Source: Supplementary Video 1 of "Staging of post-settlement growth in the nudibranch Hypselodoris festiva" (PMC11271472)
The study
The authors rear the chromodorid sea slug Hypselodoris festiva in the laboratory from eggs and describe its external form through larval, juvenile and adult life. The animals come from egg masses laid by adults collected at Shimoda, Japan.

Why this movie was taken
It documents the free-living larval stage and the larval culture. It shows several living, untreated veliger larvae, 15 days after hatching, in one field of view. According to the paper, veligers of this species have a shell and a two-lobed velum, which bears cilia. Cultures were kept at 22 °C in filtered sea water with antibiotics, about 2,000-2,500 larvae per 4 L, gently stirred and fed the alga Chaetoceros sp. There is no stain or fluorescent marker; colours are those seen by ordinary light. Larvae in this study were recorded with a stereomicroscope and digital camera; whether these were filmed in the culture beaker or in a dish is not stated. Single panel, with no clock or scale bar in the frames seen; frame interval and magnification are not given.

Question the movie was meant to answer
What do the larvae look like at this age, and how do they behave in the water?

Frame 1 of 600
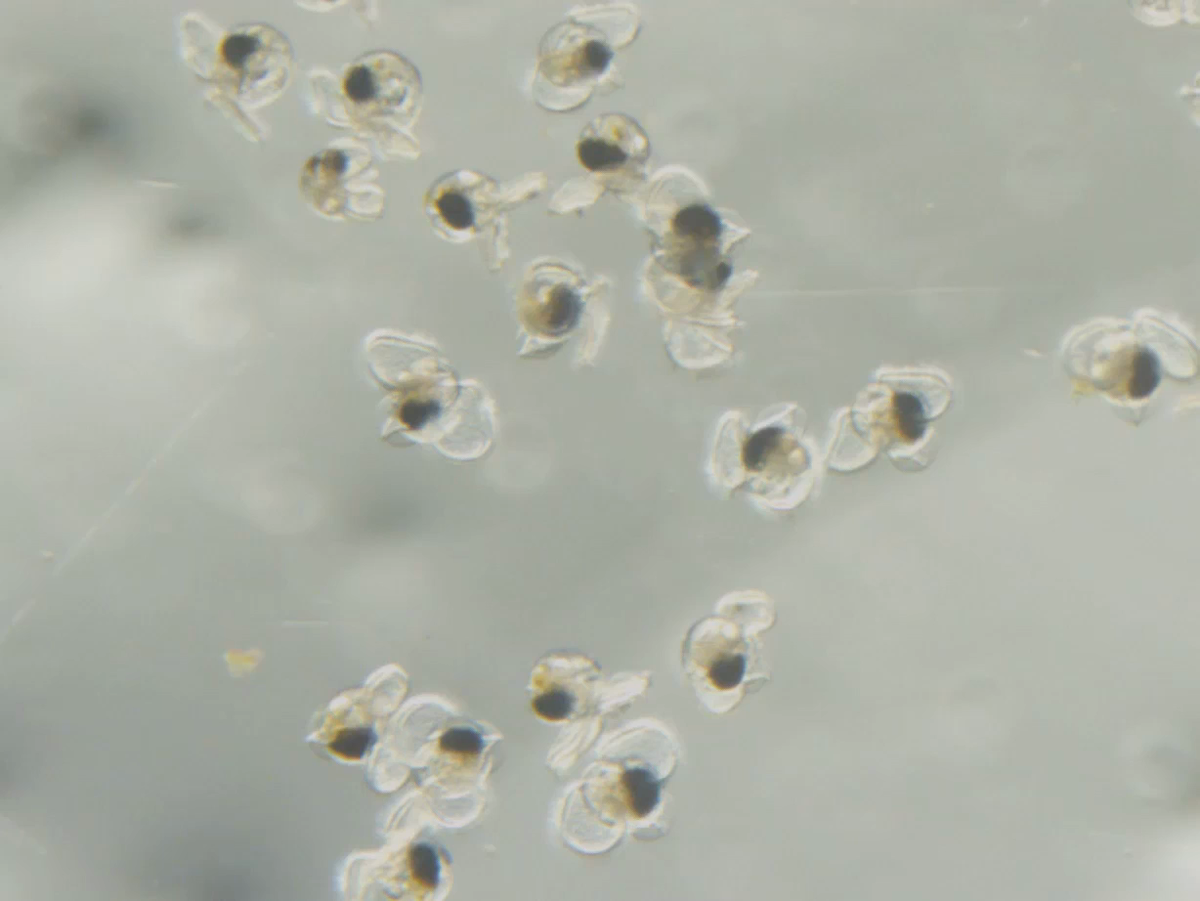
These are planktotrophic veligers of *Hypselodoris festiva*, each a body housed in a transparent shell with a two-lobed velum extended from its opening. In veligers generally, long prevelar cilia on the lobe rims beat in metachronal waves that drive swimming and, working with a shorter postoral band, capture algae, which a food groove carries to the mouth. One organ thus provides both propulsion and food. A retractor muscle can pull velum and foot into the shell, stopping both. The movie asks how these untreated larvae look and use this apparatus 15 days after hatching.

Most larvae in focus have the velum deployed, the posture for swimming and feeding: some show the lobes face-on as broad, clear discs, others edge-on as narrow blades. Their varied orientations suggest suspended animals rather than a settled layer, though one frame cannot show movement. The pointed flap beside several shells is probably the foot, perhaps with its operculum. Golden-brown viscera are consistent with a gut holding diatom pigment from *Chaetoceros*. The compact, very dark mass is probably the digestive gland: in a later, metamorphosing larva of this species the authors label the one compact pigmented mass in the shell as digestive gland (Supplementary Video 2). A separate pigmented mantle organ is not excluded at this age. Individual cilia are not resolved, so their beating must be inferred from later motion.

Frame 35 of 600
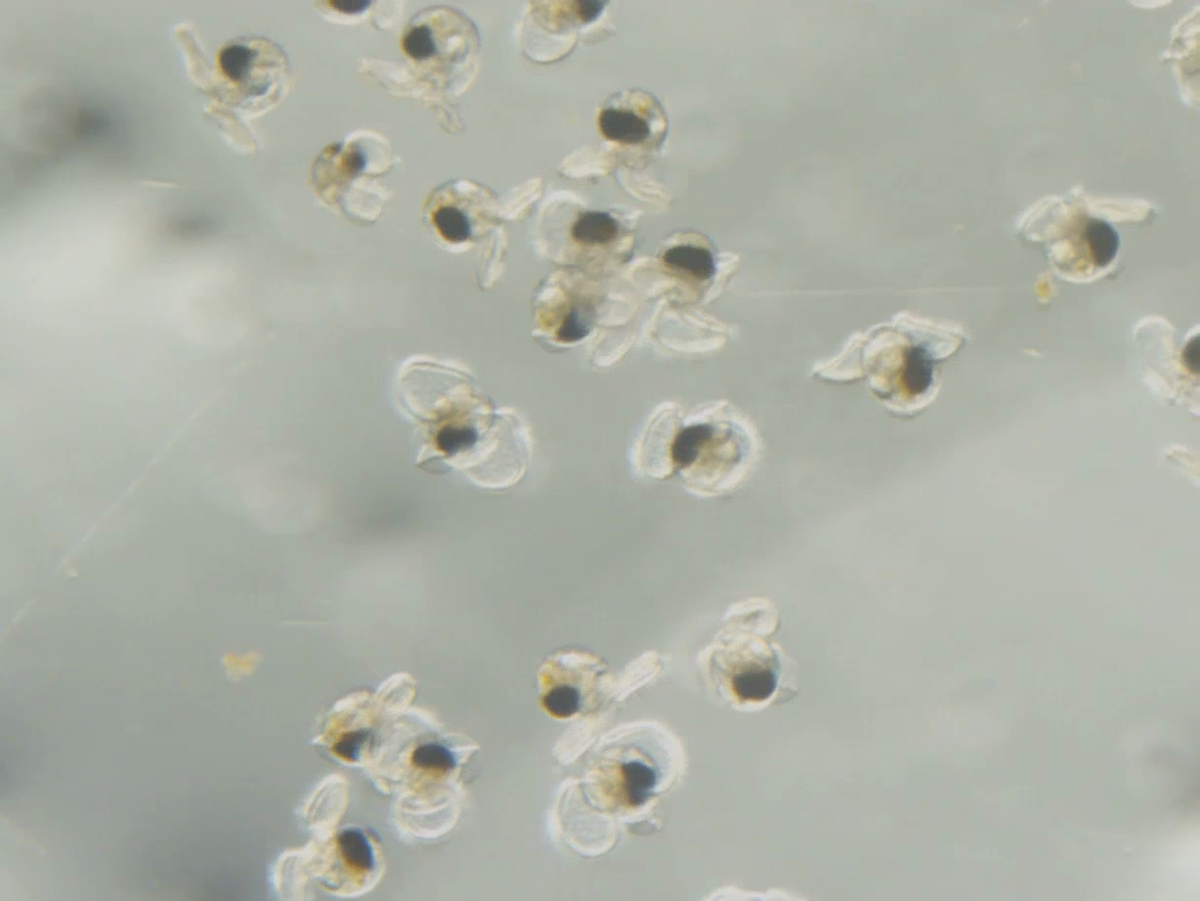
The veligers are swimming under their own power, each on its own course. The larva at the right edge advances and turns, one in the middle moves off sideways, and several neighbours barely shift. A uniform current would carry them all together, so ciliary thrust from each velum, perhaps with local eddies, is the better explanation. The near-stationary larvae keep their lobes spread, so they are probably hovering, with ciliary lift roughly balancing the weight of the shell, though contact with a surface is possible.

Two overlapping larvae slide apart without either withdrawing, which fits swimmers at different depths. Several lobes change from broad discs to narrow blades as the body tilts or the lobes are re-angled, which would redirect thrust; the lobes stay out, so this is not retraction. A golden particle travels beside the right-hand larva while a similar clump elsewhere stays put, so it is probably stuck to that larva or drawn along in its flow; ingestion is not visible.

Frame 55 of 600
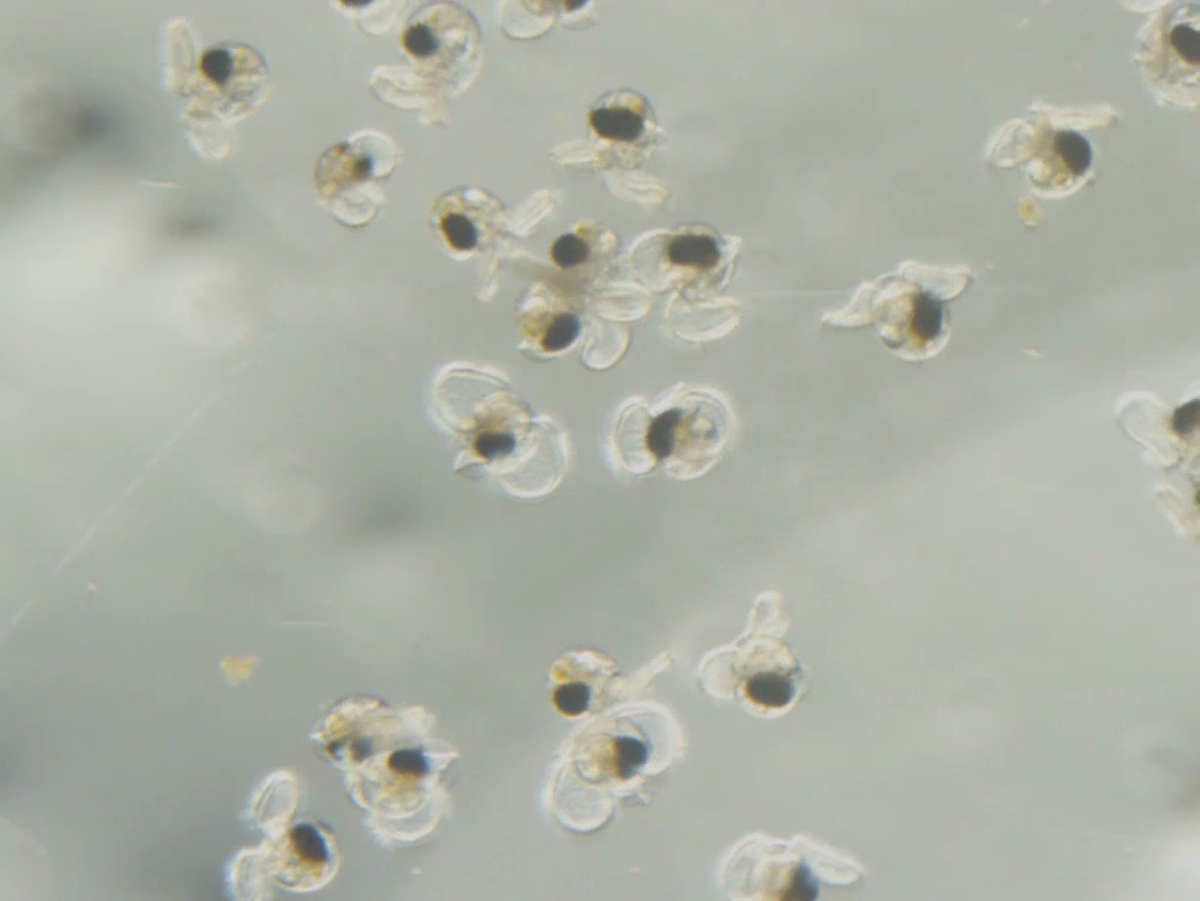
The travelling veligers swim velum-first, with the shell trailing. The two larvae on the right climb toward the side their lobes face, another enters the bottom of the field lobes leading, and one at lower left moves off toward its lobes. This fits what is known of veligers, whose prevelar cilia drive water back past the shell and so pull the body forward. A larva seen lobes-on slides sideways instead; its main thrust probably runs along our line of view, so its true path is hidden.

The golden particle keeps nearly the same place behind the shell of the upper right larva throughout its climb. A free particle in backward-driven water should fall behind, so adhesion or a mucus tether is now more likely than entrainment. It lies away from the velum, so it is not being captured there.

In the crowded central group, larvae turn and overlap with lobes still spread, so close approach has not visibly triggered withdrawal.

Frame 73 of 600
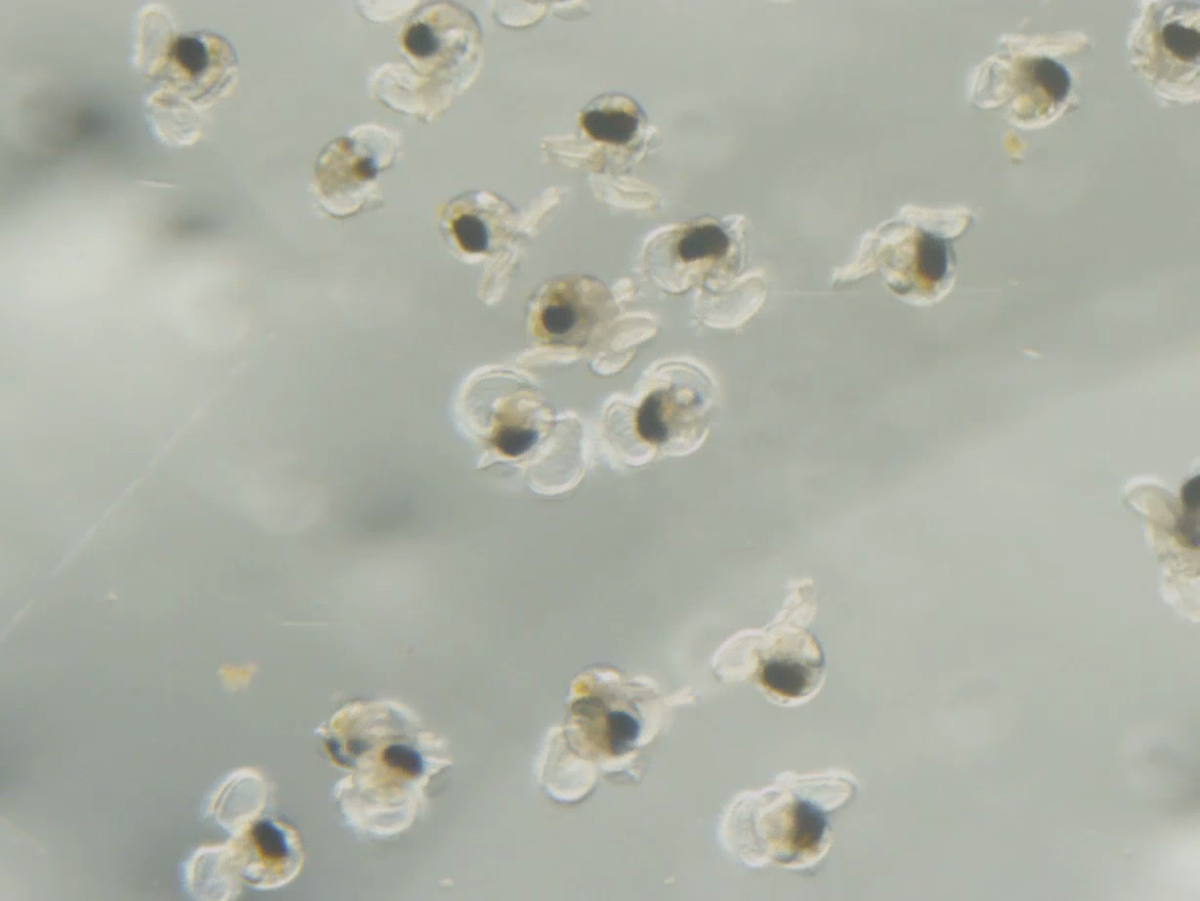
The veligers keep swimming velum-first. One at the lower edge climbs fully into view behind its lobes, the lower-left larva continues lobes leading, and the upper right larva rises with its golden particle still trailing at a nearly constant gap, which strengthens the case for attachment.

In the central group, one larva travels over the projected position of its neighbour until a single dark mass shows, with extra lobes projecting around it. The neighbour is not visibly pushed aside, so the two probably pass at different depths. Two larvae just below close until their lobes nearly meet, and both stay extended: any pressure wave was evidently too weak to trigger withdrawal.

Several larvae remain nearly in place with lobes out, yet facing different ways. Hovering against gravity should align them, so my earlier hovering explanation weakens; surface contact, thrust along our line of sight, or slowed or arrested cilia, known in other veligers, are alternatives. Extended lobes alone do not prove active beating.

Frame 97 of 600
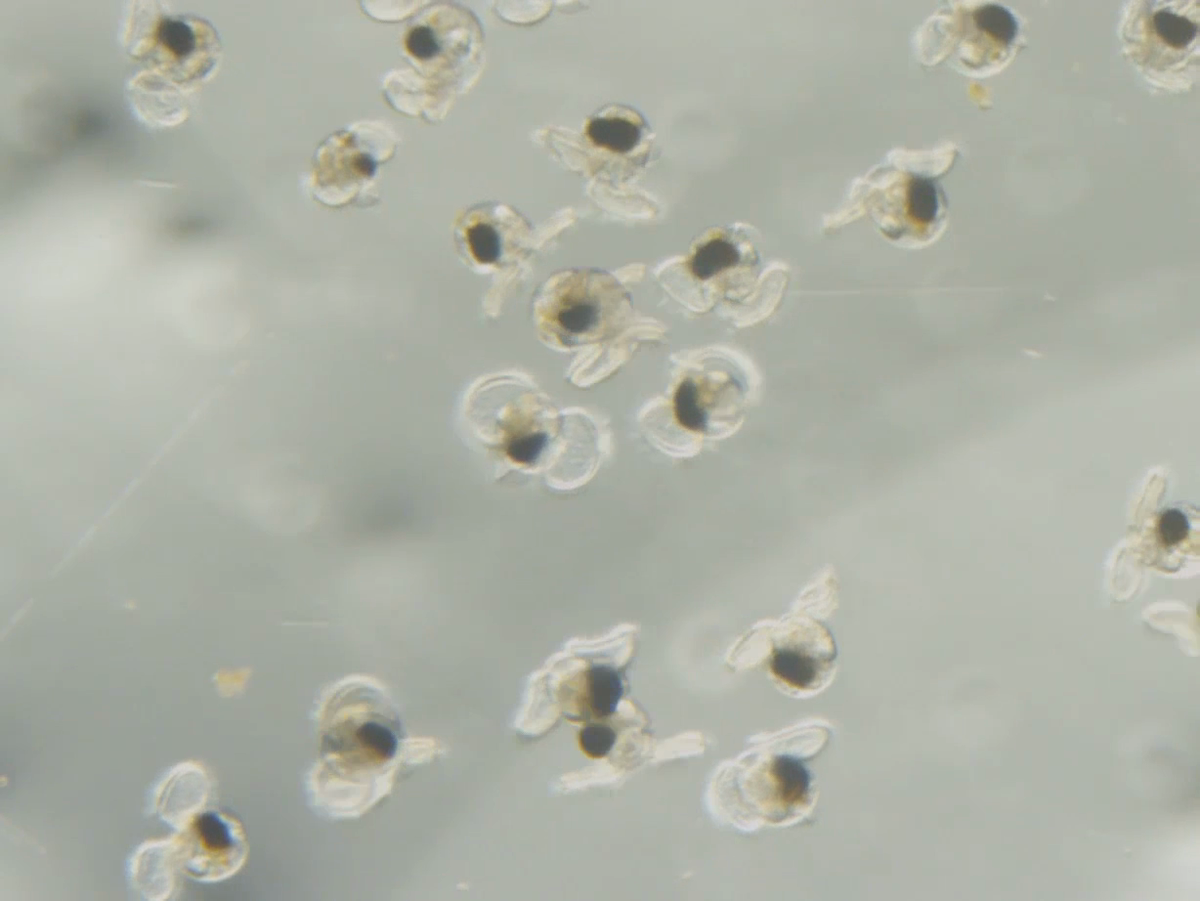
Two veligers swim past one another at different depths, each drawn along by its own velum. In the lower central pair, the outlines merge and then separate: one larva goes up toward the side its lobes face, while the other emerges beneath it, heading down and lobes first. Both keep the velum out, so the crossing triggered no visible withdrawal, and the single dark mass seen at their overlap was two animals in line. The pair above, whose lobes nearly met, has also parted with lobes extended. At the right edge, a second larva's lobe now shows beneath the first.

Several slow central larvae creep a short way in roughly the same direction, many toward their lobes. Weak ciliary thrust would explain this and argues against complete arrest, but a gentle local eddy could also carry them.

The upper right larva keeps climbing with its golden particle close behind, as expected if it is attached.

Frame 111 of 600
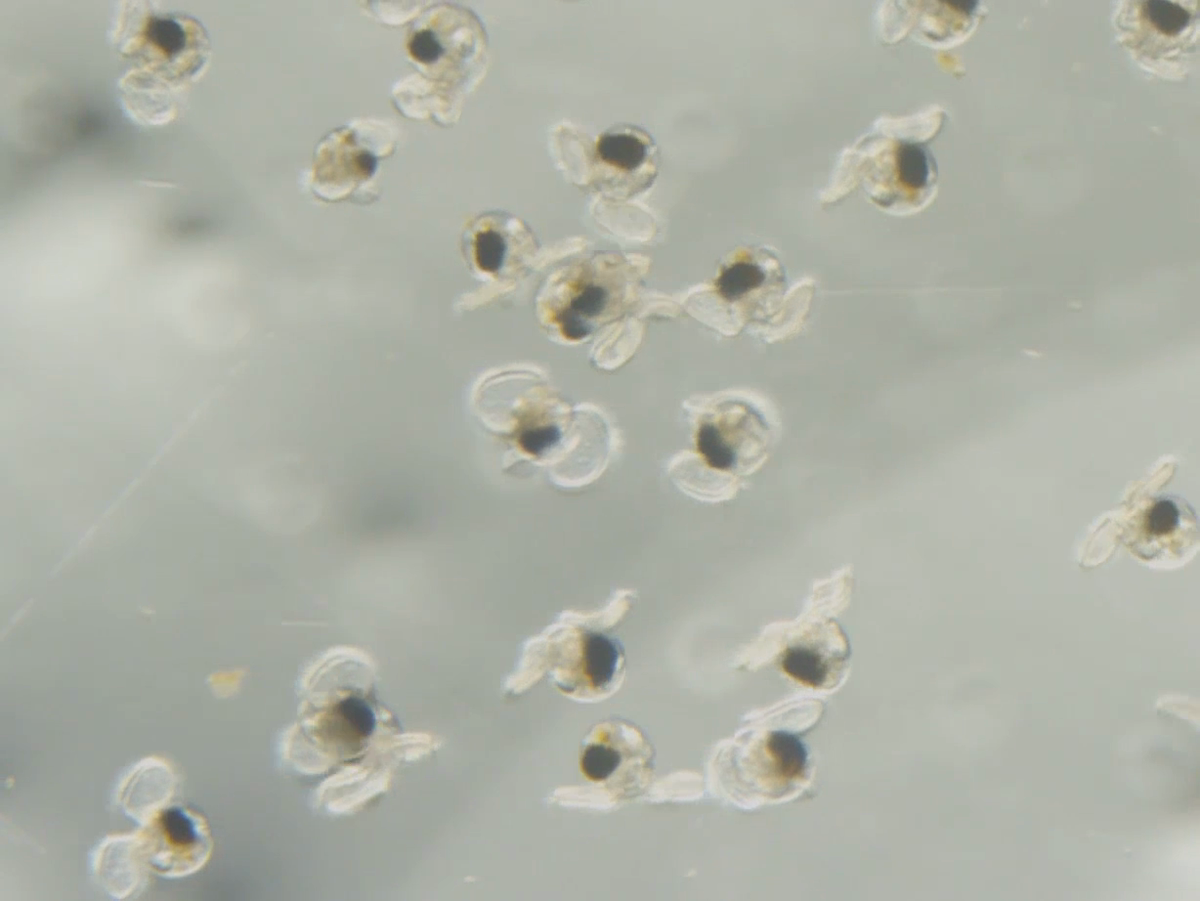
Active ciliary swimming, not drift, still explains most of the movement. The lower-left veliger swims several times farther than the free golden clump near it, which barely moves and so suggests weak local flow, unless it lies at another depth. Two larvae on the right of the central group move obliquely downward toward their lobes, farther than their slower neighbours. This strengthens the case for thrust from their own velum, though a shared eddy may add to it.

The central animal that showed one dark mass now shows two, with extra lobes around it, so two larvae had lined up at different depths and are starting to separate. Another lower-left outline probably also holds two animals, since it now shows about four lobes.

The lower central pair draws fully apart, each lobes first. The descending larva's lobe then reaches a neighbour's outline in projection, and both stay extended. Larvae thus keep the swimming and feeding posture through repeated close passes, although actual contact cannot be confirmed.

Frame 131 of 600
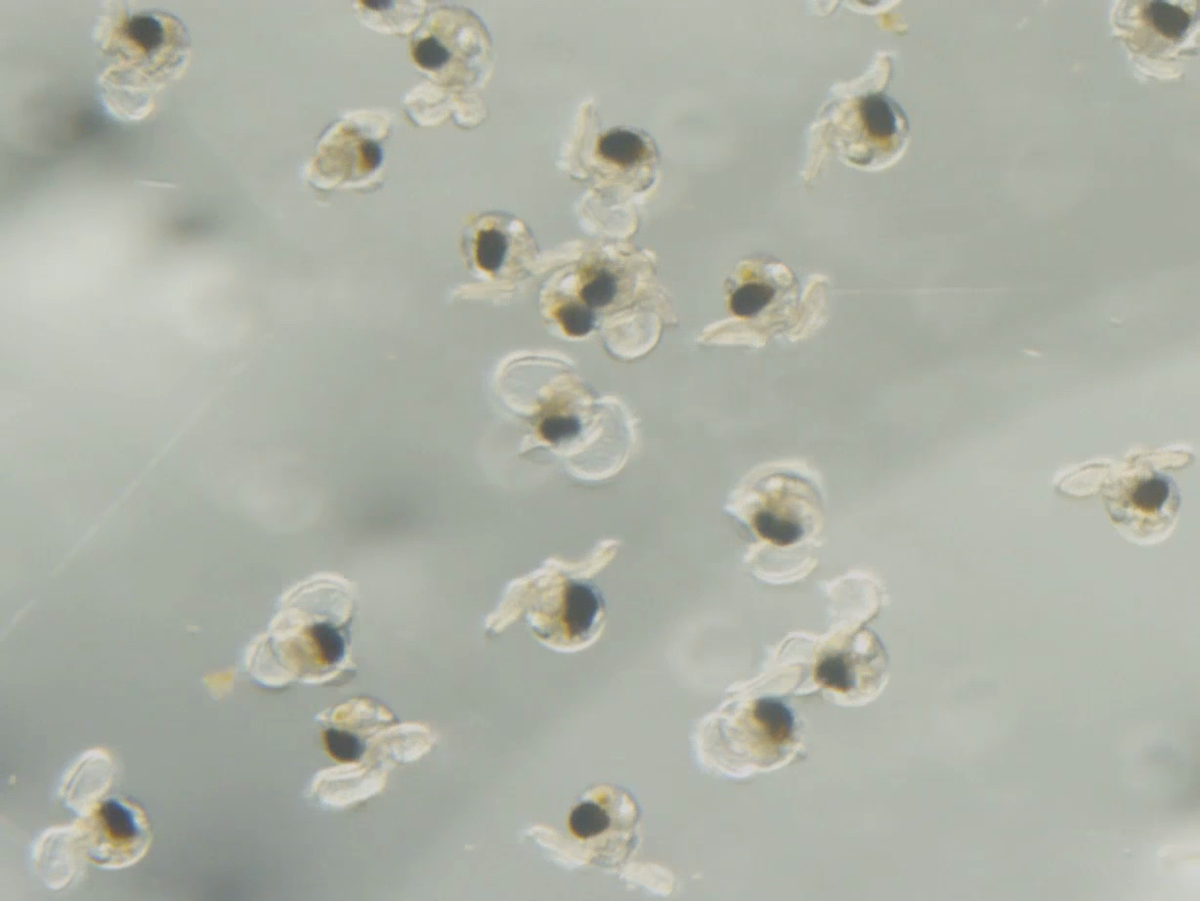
The velum continues to pull individual veligers along different courses. The lower-left outline has now separated into two larvae, confirming the suspected overlap: one climbs away lobes first while the other stays nearly in place. The larva farther toward the corner advances lobes first, well past the distance covered by the nearby free clump, so a shared current is again a poor explanation.

One larva below the central group descends toward its lobes, and the bottom larva does the same, leaving the neighbour its lobe had overlapped. That neighbour instead rises until its lobes overlap those of the larva above. The upper one turns and shifts sideways, not toward its lobes, an exception to velum-first travel. Contact or the neighbour's ciliary flow could displace it, but so could its own uneven thrust or tilt. Neither withdraws, so the encounter has not visibly triggered the retractor response.

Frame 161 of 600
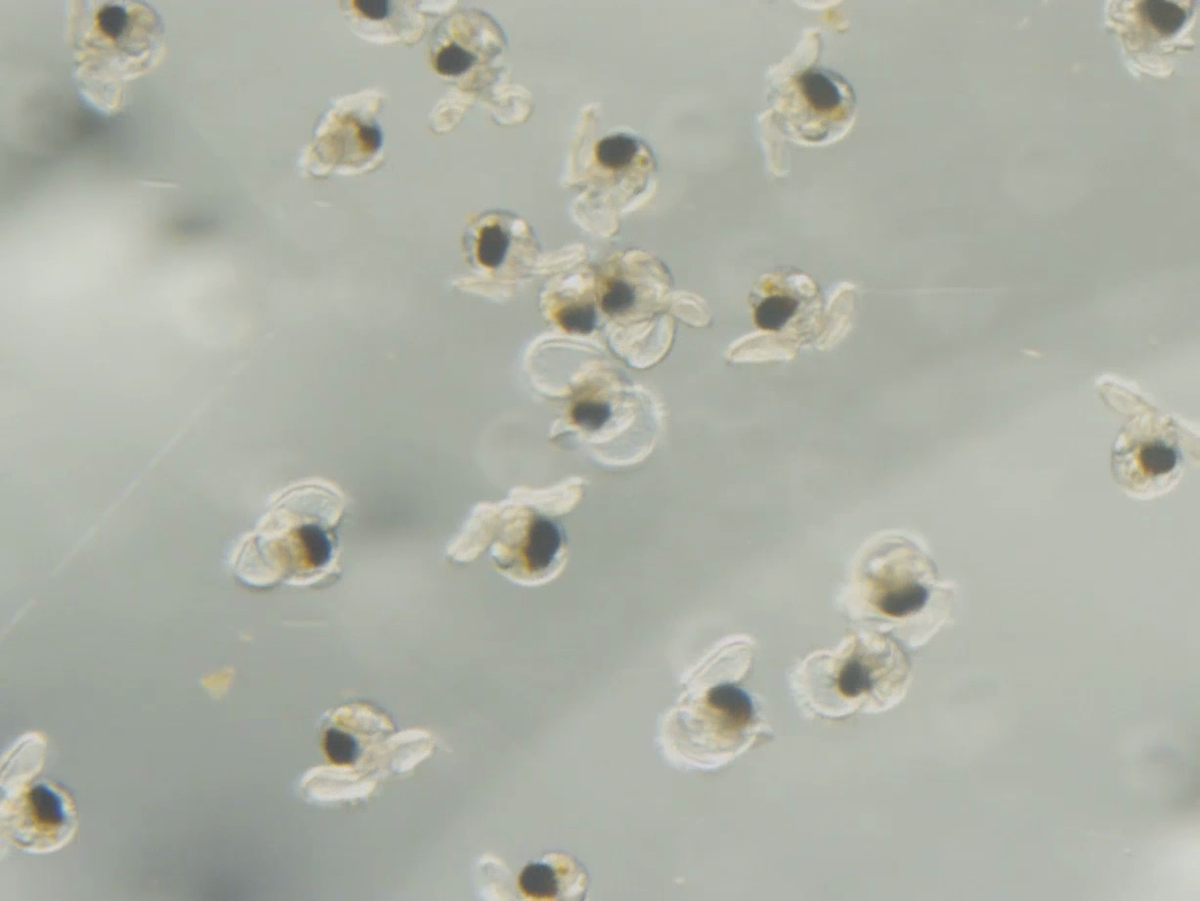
The veligers keep steering apart by velar thrust, and a second encounter tests whether crowding triggers withdrawal. At lower right, one larva travels obliquely downward until its lower lobe overlaps the raised lobe of its neighbour. That neighbour shifts little but turns: its raised lobe no longer projects freely, while the other spreads broadly to the side. The missing lobe could be folded by contact, turned, or hidden by overlap. Full retraction is excluded, because the retractor would normally draw in both lobes. The larva beneath has meanwhile separated toward its own lobes.

Velum-first swimming continues elsewhere: the lower-left climber and the larva below the central group rise lobes first, while the corner and bottom larvae leave toward theirs. The free clump hardly moves, so these divergent courses still point to ciliary propulsion. The central overlapping pair has opened into two distinct bodies, supporting a crossing at different depths. At upper right, the golden particle still accompanies its larva to the edge of view, as attachment predicts.

